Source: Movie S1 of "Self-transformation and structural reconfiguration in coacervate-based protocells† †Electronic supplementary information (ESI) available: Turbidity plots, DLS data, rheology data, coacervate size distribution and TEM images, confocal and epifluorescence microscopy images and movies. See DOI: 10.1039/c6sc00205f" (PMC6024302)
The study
The authors make cell-free micro-droplets from a cationic polymer (PDDA) and a small dipeptide (FMOC-AA) at pH 8.5, and test how their structure responds to changes in pH. No living cells are present.

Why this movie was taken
It belongs to the tests of raising the pH again. PDDA (100 kDa)/FMOC-AA (1:1) droplets were first acidified slowly with glucono-δ-lactone for about 20-30 min, giving the starting material, aster-like structures with dipeptide fibres around a core. Sodium hydroxide (about 20 mM) was then added to the capillary slide, where it spreads as a gradient from the top to the bottom of the sample. Single-panel epifluorescence view; blue to cyan is Hoechst 33258, a dye that binds peptide fibres and is also taken up by the droplets. 16 frames; the frame interval is not stated for the movie. The scale bar label is small and appears to read 31 µm.

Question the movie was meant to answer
Does adding hydroxide change the shape, size or number of the fluorescent structures, and if so how, where and how fast?

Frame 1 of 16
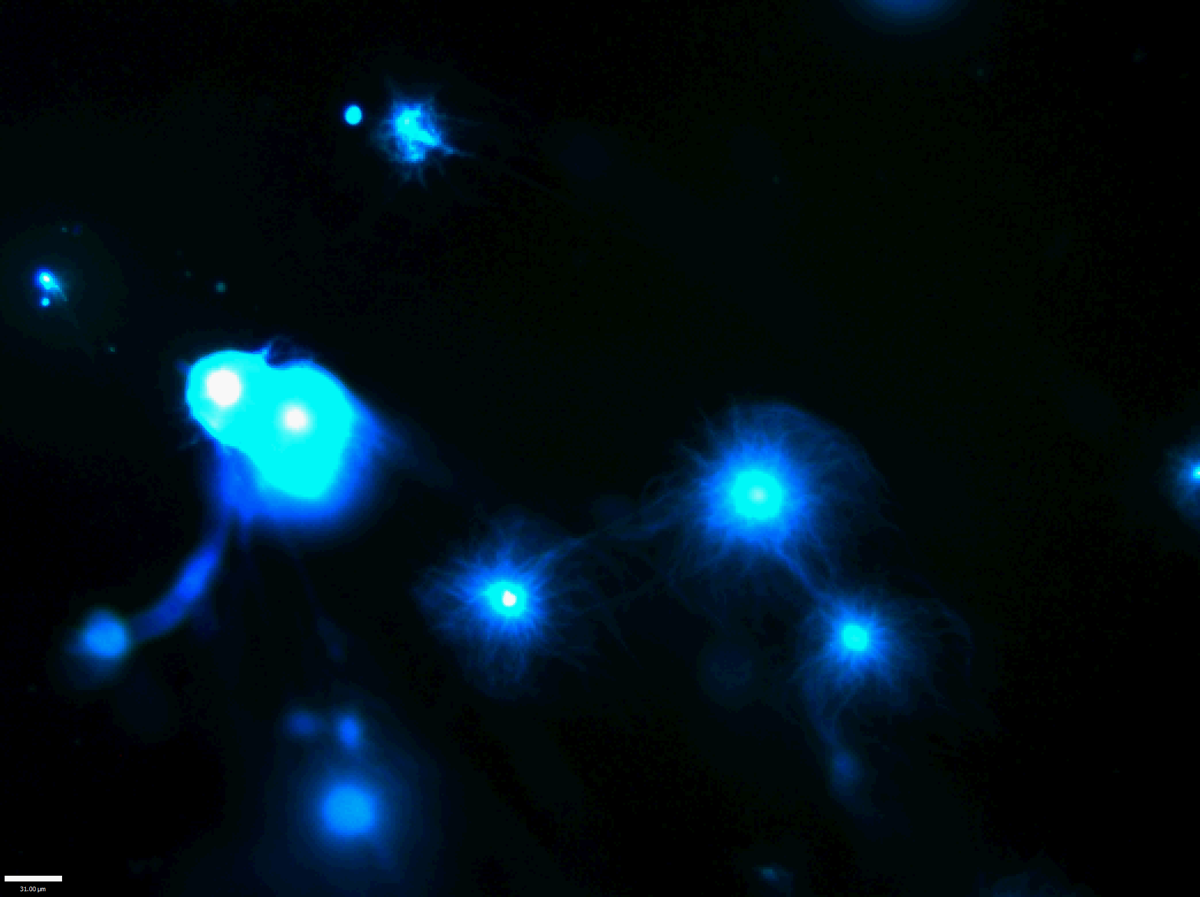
These cell-free protocells are held together by charge. At pH 8.5 the dipeptide FMOC-AA carries a negative carboxylate that pairs with cationic PDDA, and the two condense into liquid coacervate droplets. Slow acidification by glucono-δ-lactone protonates the carboxylate, weakening that pairing; the neutral peptide then stacks through its aromatic FMOC groups and hydrogen bonds into fibres, as is known for related FMOC-dipeptides (PMC9505424). Hydroxide should recharge the peptide, so the experiment asks whether the fibres dissolve and free PDDA can recapture the peptide as droplets.

Most of the population is still in its acid-shaped state. Three well-focused asters have dense, Hoechst-rich cores surrounded by fine radial fibres, the largest halo spanning roughly 100 µm, which suggests that the fibres grew outward from droplets acting as peptide reservoirs. Fibre strands link neighbouring asters, and a thicker tail joins the large mass to a smaller body. That mass contains two brighter cores, so it is probably a cluster of droplets or asters, though saturation hides its interior. A smooth, round body beside the small upper aster lacks visible fibres; it may be a droplet that never converted or one already stripped by base. Hoechst labels both fibres and droplets, so shape must distinguish them. One frame cannot show a response, but hydroxide should reach the upper asters first.

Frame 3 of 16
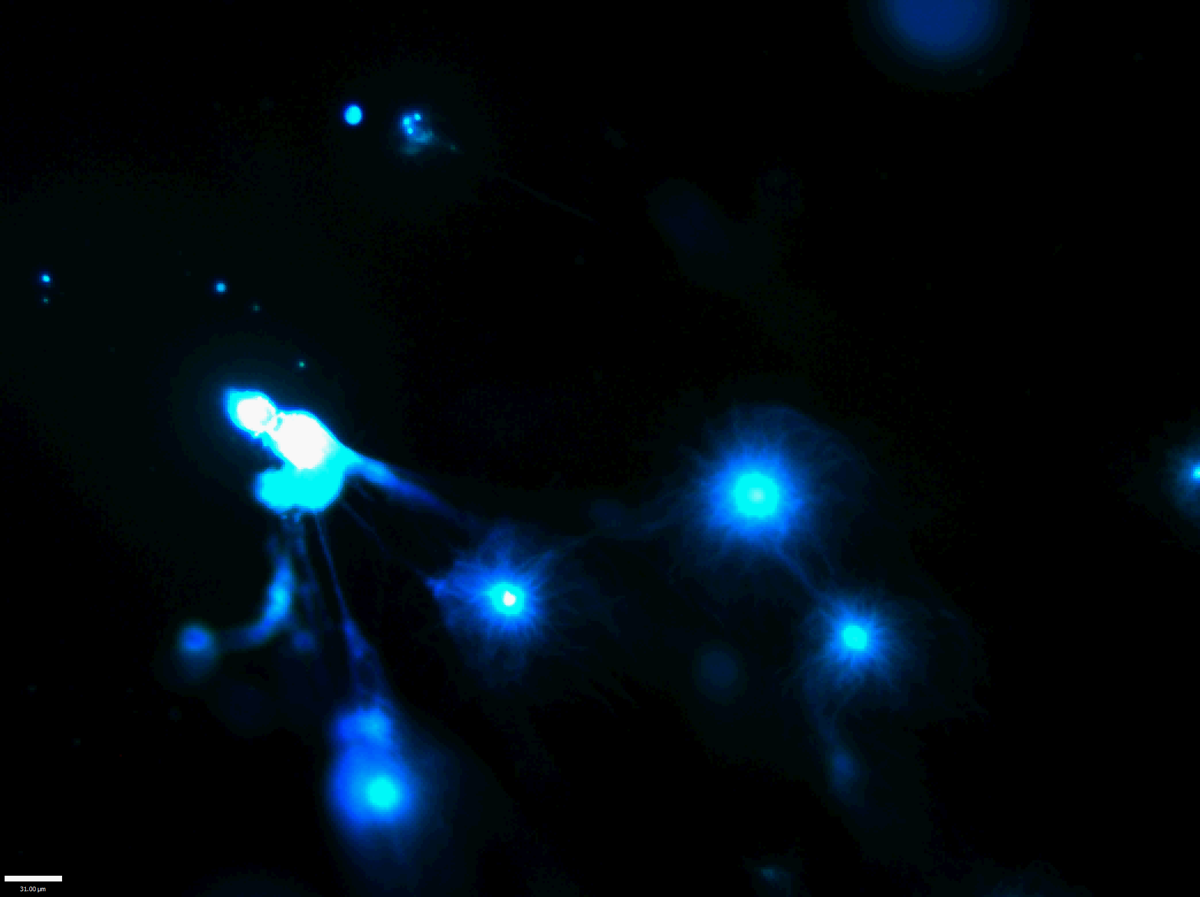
Hydroxide has begun dismantling the fibre state, starting on the side where the base enters. Most of the change comes in the second half of the interval. The small upper aster loses nearly all its fibres and leaves a few compact, Hoechst-bright beads, while the small body at the left edge loses its tail. Recharged peptide is probably leaving the stacked fibres and pairing again with PDDA, though Hoechst alone cannot prove that the beads are liquid coacervate. The round neighbour keeps its size and brightness, as expected of a droplet that has no fibres to lose.

The large mass loses about half its bright area, resolves into distinct lobes and retreats from the incoming base. Strands now stretch from it to nearby bodies. The tailed body moves about 50 µm and the lowest body shifts toward the mass, while the three lower asters stay put. Uneven fibre loss may be letting the remaining network contract, but a hazy, out-of-focus body drifts more than 60 µm away from the base side in the same interval, so flow is present and may move whatever is not anchored. Those lower asters keep their cores and most of their fibres, as expected ahead of an advancing pH front that may be carried partly by this flow.

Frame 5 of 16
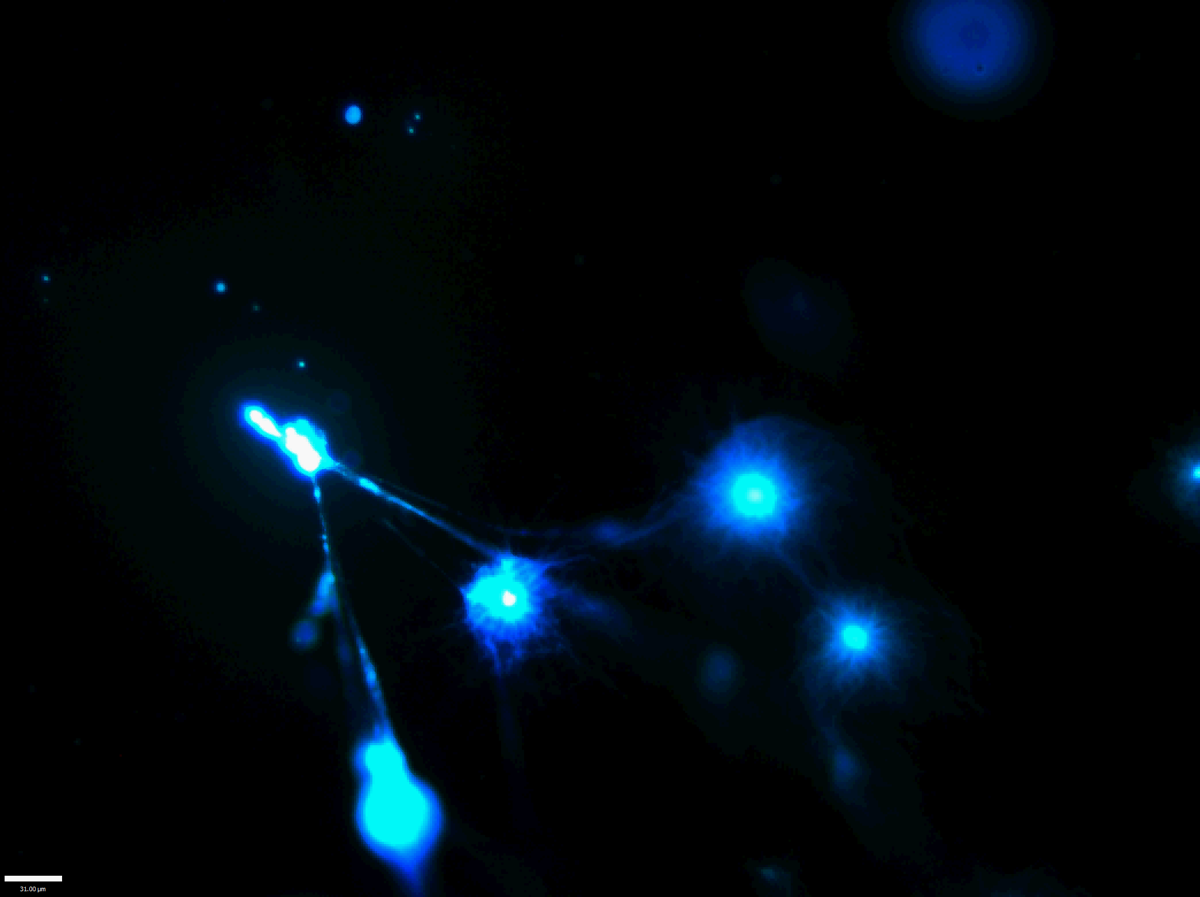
The fibre state is now collapsing deeper into the network. The shrinking mass loses its lower lobe, and the links running from it become thin, straight and beaded. Beading would fit fibre bundles softening into liquid threads that break into droplets, but patchy fibre loss could look the same. The aster nearest the mass draws its halo into a shorter, denser, more Hoechst-bright shell around a stationary core, shortening first on the side facing the base, while the lowest body brightens into a compact, smooth-edged form. Peptide and dye are probably concentrating there as fibres collapse, though a focus change may contribute to the lowest body's brightening.

The two right-hand asters barely change, although the larger sits closer to the base side than the collapsing one, so the front is probably slanted or local. The upper aster's remnant shrinks to two tiny beads, suggesting that much of its peptide dissolved or dispersed rather than being recaptured, and its round neighbour begins to dim.

A small tailed body swings about 60 µm toward the strand. Contraction of its tail could pull it in, but out-of-focus bodies are still drifting away from the base side, so flow could carry it too.

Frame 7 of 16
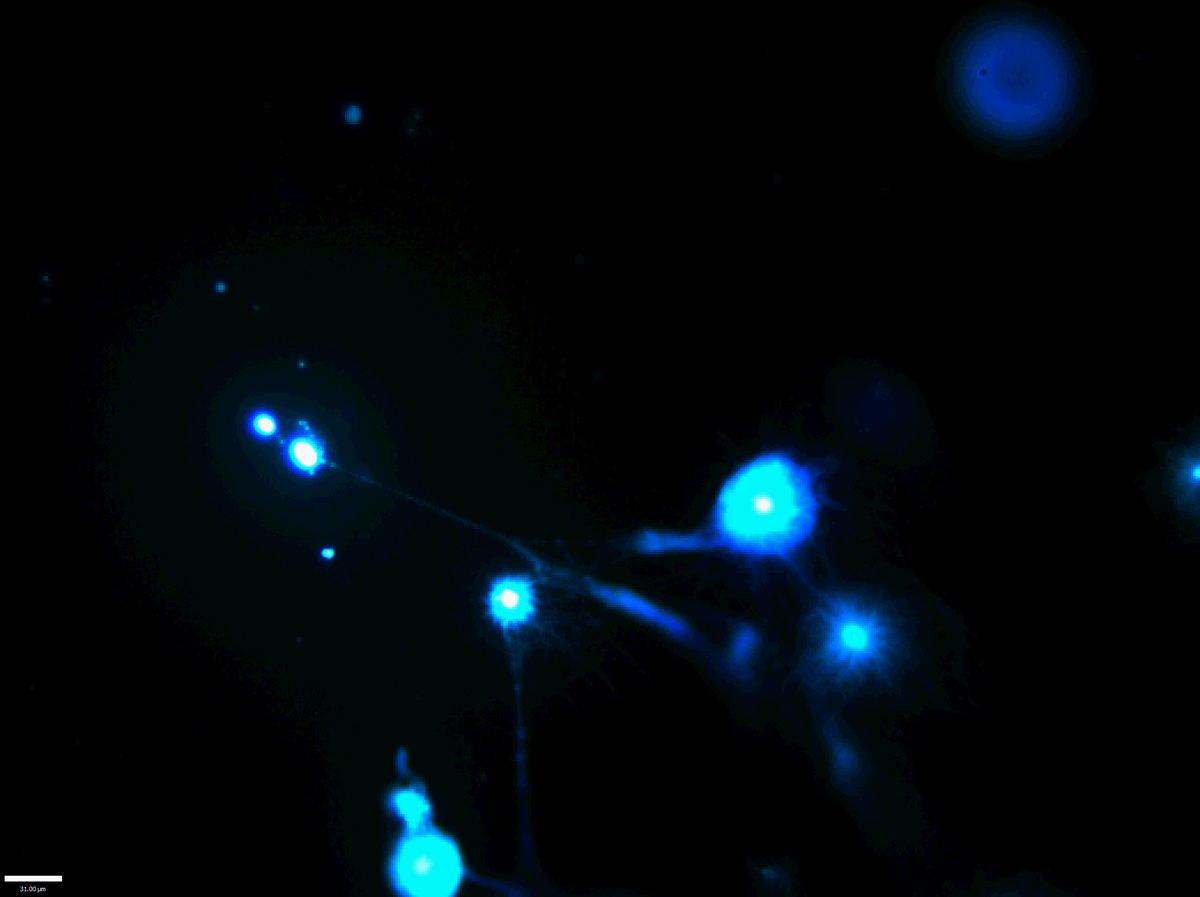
The fibre network is now resolving into separate, rounded bodies. The remaining mass divides into two round, bright bodies. Its beaded link to the lowest body thins, breaks and leaves one compact bead, strengthening the case for liquid threads breaking up under surface tension, although fluidity is untested. The lowest body moves roughly 30 µm away from the mass, perhaps drawn by its surviving fibres as that link weakens, but out-of-focus bodies drift in a similar direction, so flow may also carry it.

The middle aster's shell contracts to about 60% of its former width around a fixed core, with faint fibres persisting mostly away from the base. The larger right-hand aster now condenses into a dense, sharply bounded body with fringes on its far side, repeating its neighbour's earlier stage; the lower-right aster remains unchanged. This sequence supports an advancing pH front.

Near the base side, the round droplet-like body and tiny beads dim strongly while asters not yet reached lose only a few per cent. Uniform bleaching therefore cannot explain it; peptide or dye loss after the front passes is likely, although base could also alter Hoechst fluorescence.

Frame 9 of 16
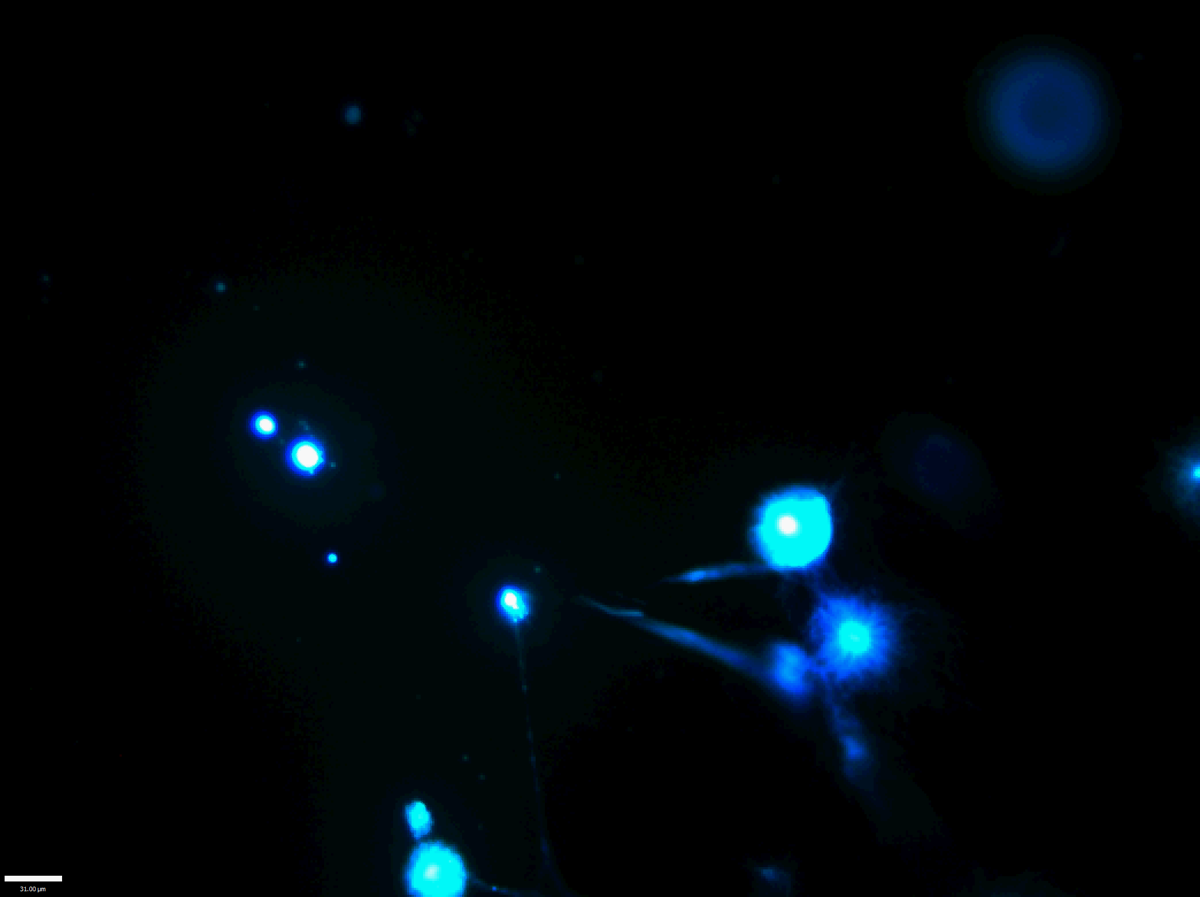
The front is now finishing the middle aster and severing the network's last long link. That aster loses almost all its remaining fringe, its bright mass falling from about 28 to 19 µm across around a fixed core, so hydroxide has probably dissolved the fibres while the core persists. The link from the two round bodies breaks early; beads appear at its free end, then disappear as the end tapers, so these particular fragments do not become lasting droplets.

The larger right-hand aster rounds up and shrinks from roughly 55 to 45 µm, with few fibres left. It also moves about 17 µm away from the broken link, which fits released tension, but the out-of-focus bodies drift the same way, so flow probably contributes. Surface attachment may hold the stationary cores. The lower-right aster's halo brightens without yet shortening on its base-facing side, the first sign of its neighbours' condensation, while a hazy companion body at the end of a strand drifts up against it.

The two bodies nearest the base side become smoother and lose only about a tenth of their apparent width, as expected if they are re-formed droplets slowly giving up peptide or dye.

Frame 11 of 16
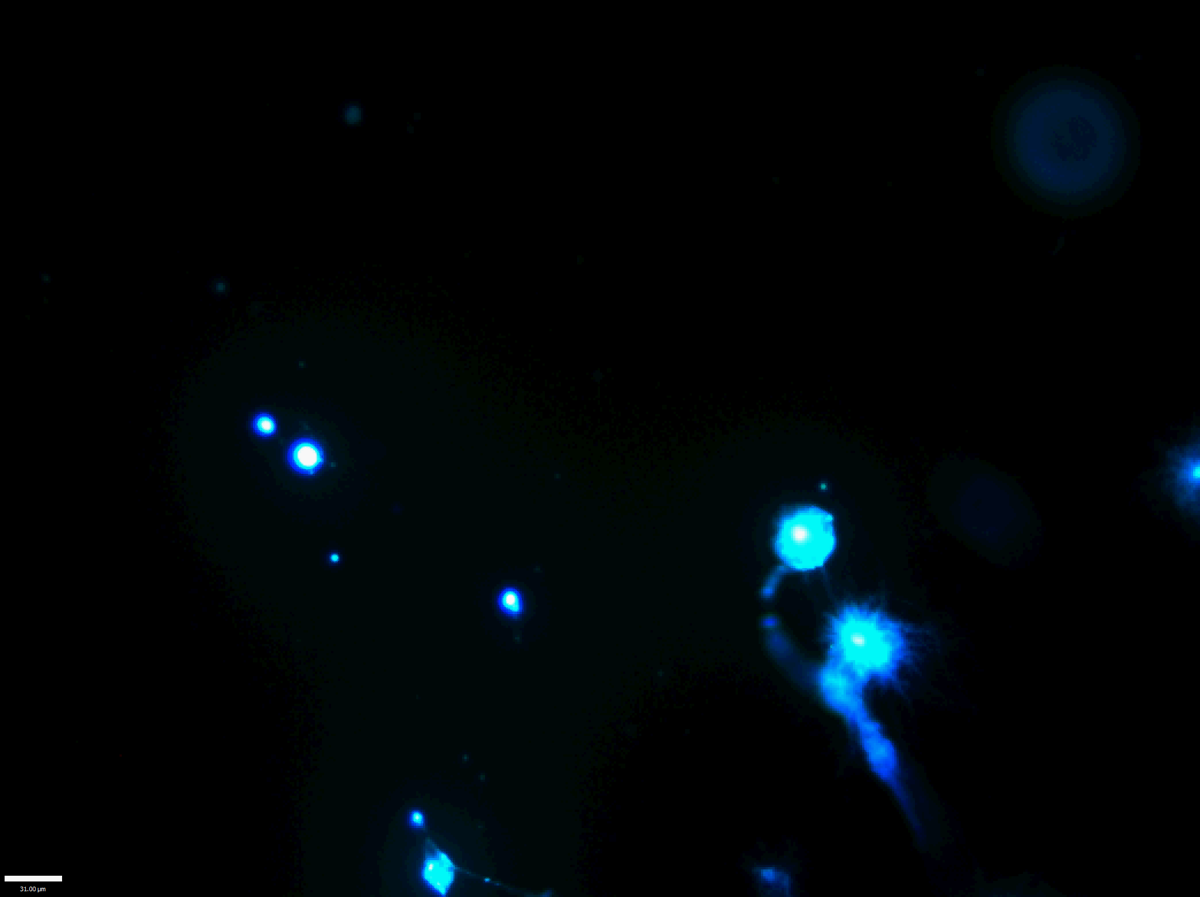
The front is now consuming the right-hand asters and stripping the condensed shells down to their cores. The larger right-hand aster shrinks from about 45 to 34 µm. The lower-right aster gathers in the hazy companion at its flank and compacts into a brighter, denser mass, with its longest fibres surviving on the side away from the base, as its neighbours' did. Farther on, a small aster at the bottom edge doubles its Hoechst signal and the right-edge aster starts to brighten after a slow decline, so the condensing stage is now reaching both.

The severed strands shorten and curl, ending in rounded tips. The lower tip recedes about 100 µm while its aster moves less than 10 µm, so drift alone cannot explain it. The strand probably dissolves from its free end and also recoils as tension is lost.

The lowest body abruptly shrinks from a round mass to a small, angular one with beaded threads at its corners, so its earlier smooth form was a transient shell rather than a finished droplet. Its corners suggest that threads still pull on it or that it is not fully liquid.

The middle aster loses its long thread, leaving a stationary, two-lobed remnant. The two round bodies nearest the base side stay round but keep dimming and shrinking slowly, so they outlast the fibres without being a fixed endpoint.

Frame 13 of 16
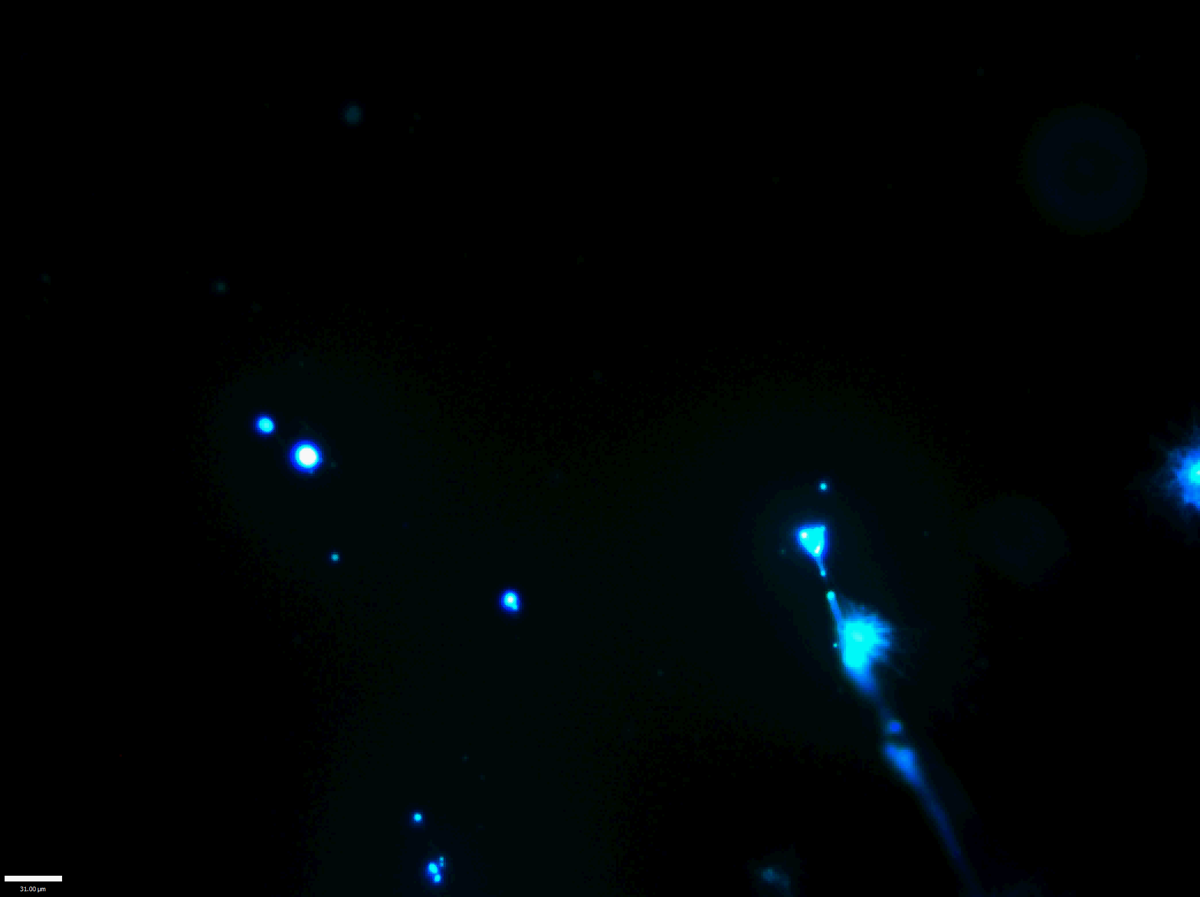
Hydroxide is now stripping the shells down to clusters of small bodies, so one aster can leave several remnants. The larger right-hand aster shrinks steadily from about 34 to 27 to 18 µm and turns from round to triangular, with distinct bright spots and a beaded tail. The lowest body loses its threads and separates into a few tiny beads. The middle remnant stays as two touching lobes of unequal size. Touching liquid droplets should fuse; these may be too viscous or still held by peptide residue.

The lower-right aster has lost its base-facing fringe but keeps fibres on the far side, again matching an advancing front. The curved strand between the two asters straightens and thins, with beads at the facing ends of its gap, which fits contraction and breakup, though drift may help reposition it.

The right-edge aster condenses strongly, its shell becoming denser and its visible signal rising by more than half, the same first response as its neighbours showed. The bottom-edge aster is already past that stage and fades. The two round bodies persist, but the smaller dims clearly and the larger narrows by about a tenth.

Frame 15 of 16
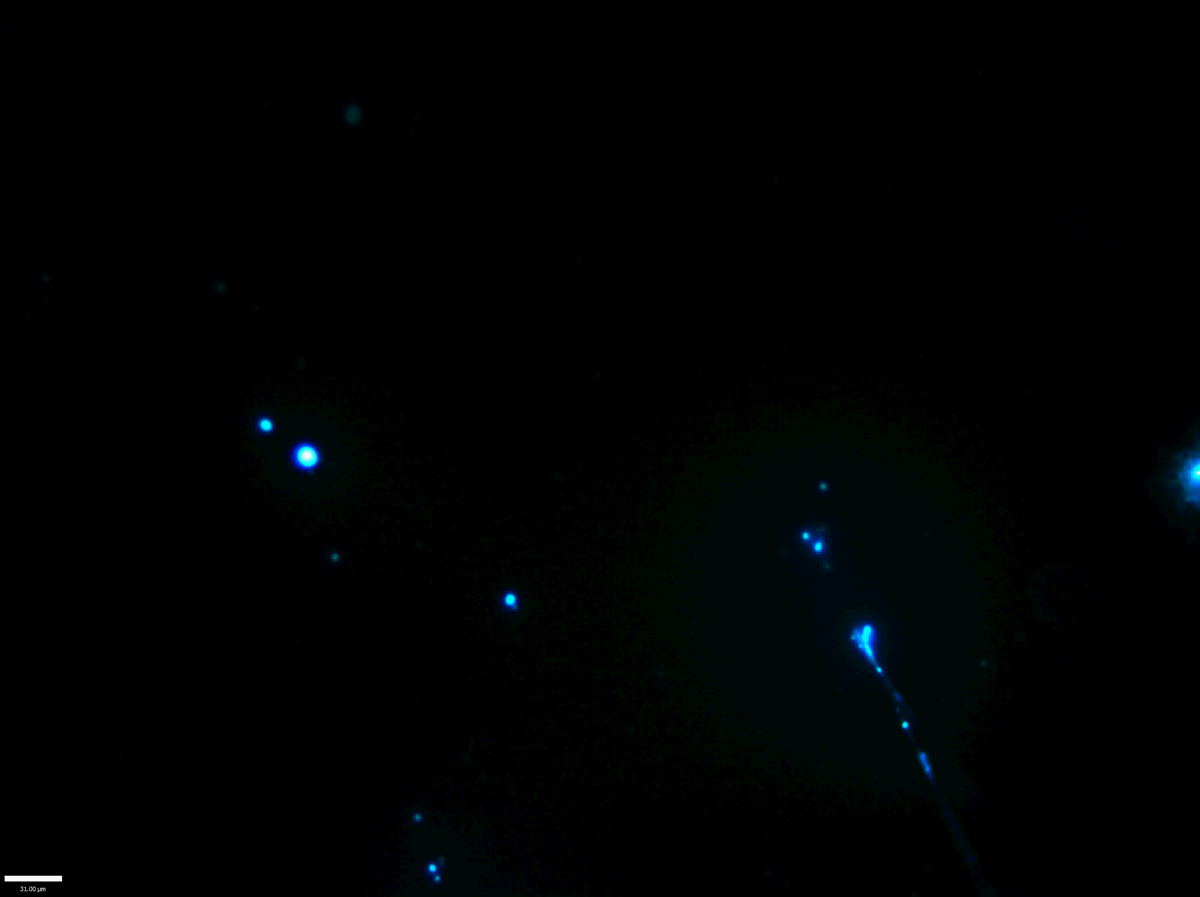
The front has now consumed the last well-framed aster. The lower-right aster sheds its far-side fringe and falls from about 32 to 13 µm across, leaving a forked remnant on a thread. Its base-facing strand disappears, perhaps retracted into the fork or dissolved. The far strand thins from a wide, hazy band into a chain of beads that shift little, so here breakup and dissolution fit better than recoil.

The larger right-hand aster's triangular remnant separates into two main beads plus faint traces, supporting the idea that peptide residue had held several small bodies together. One lobe of the middle remnant nearly vanishes, and the bottom-edge aster disappears after leaving two faint specks. Several isolated tiny beads dim, while the larger round body remains the most persistent, although it too shrinks. Small remnants probably dissolve or lose dye first, having more surface for their volume; bleaching or focus could contribute.

The right-edge aster now passes from condensing to stripping: its bright shell contracts and its visible signal falls by about half, while the core stays bright.

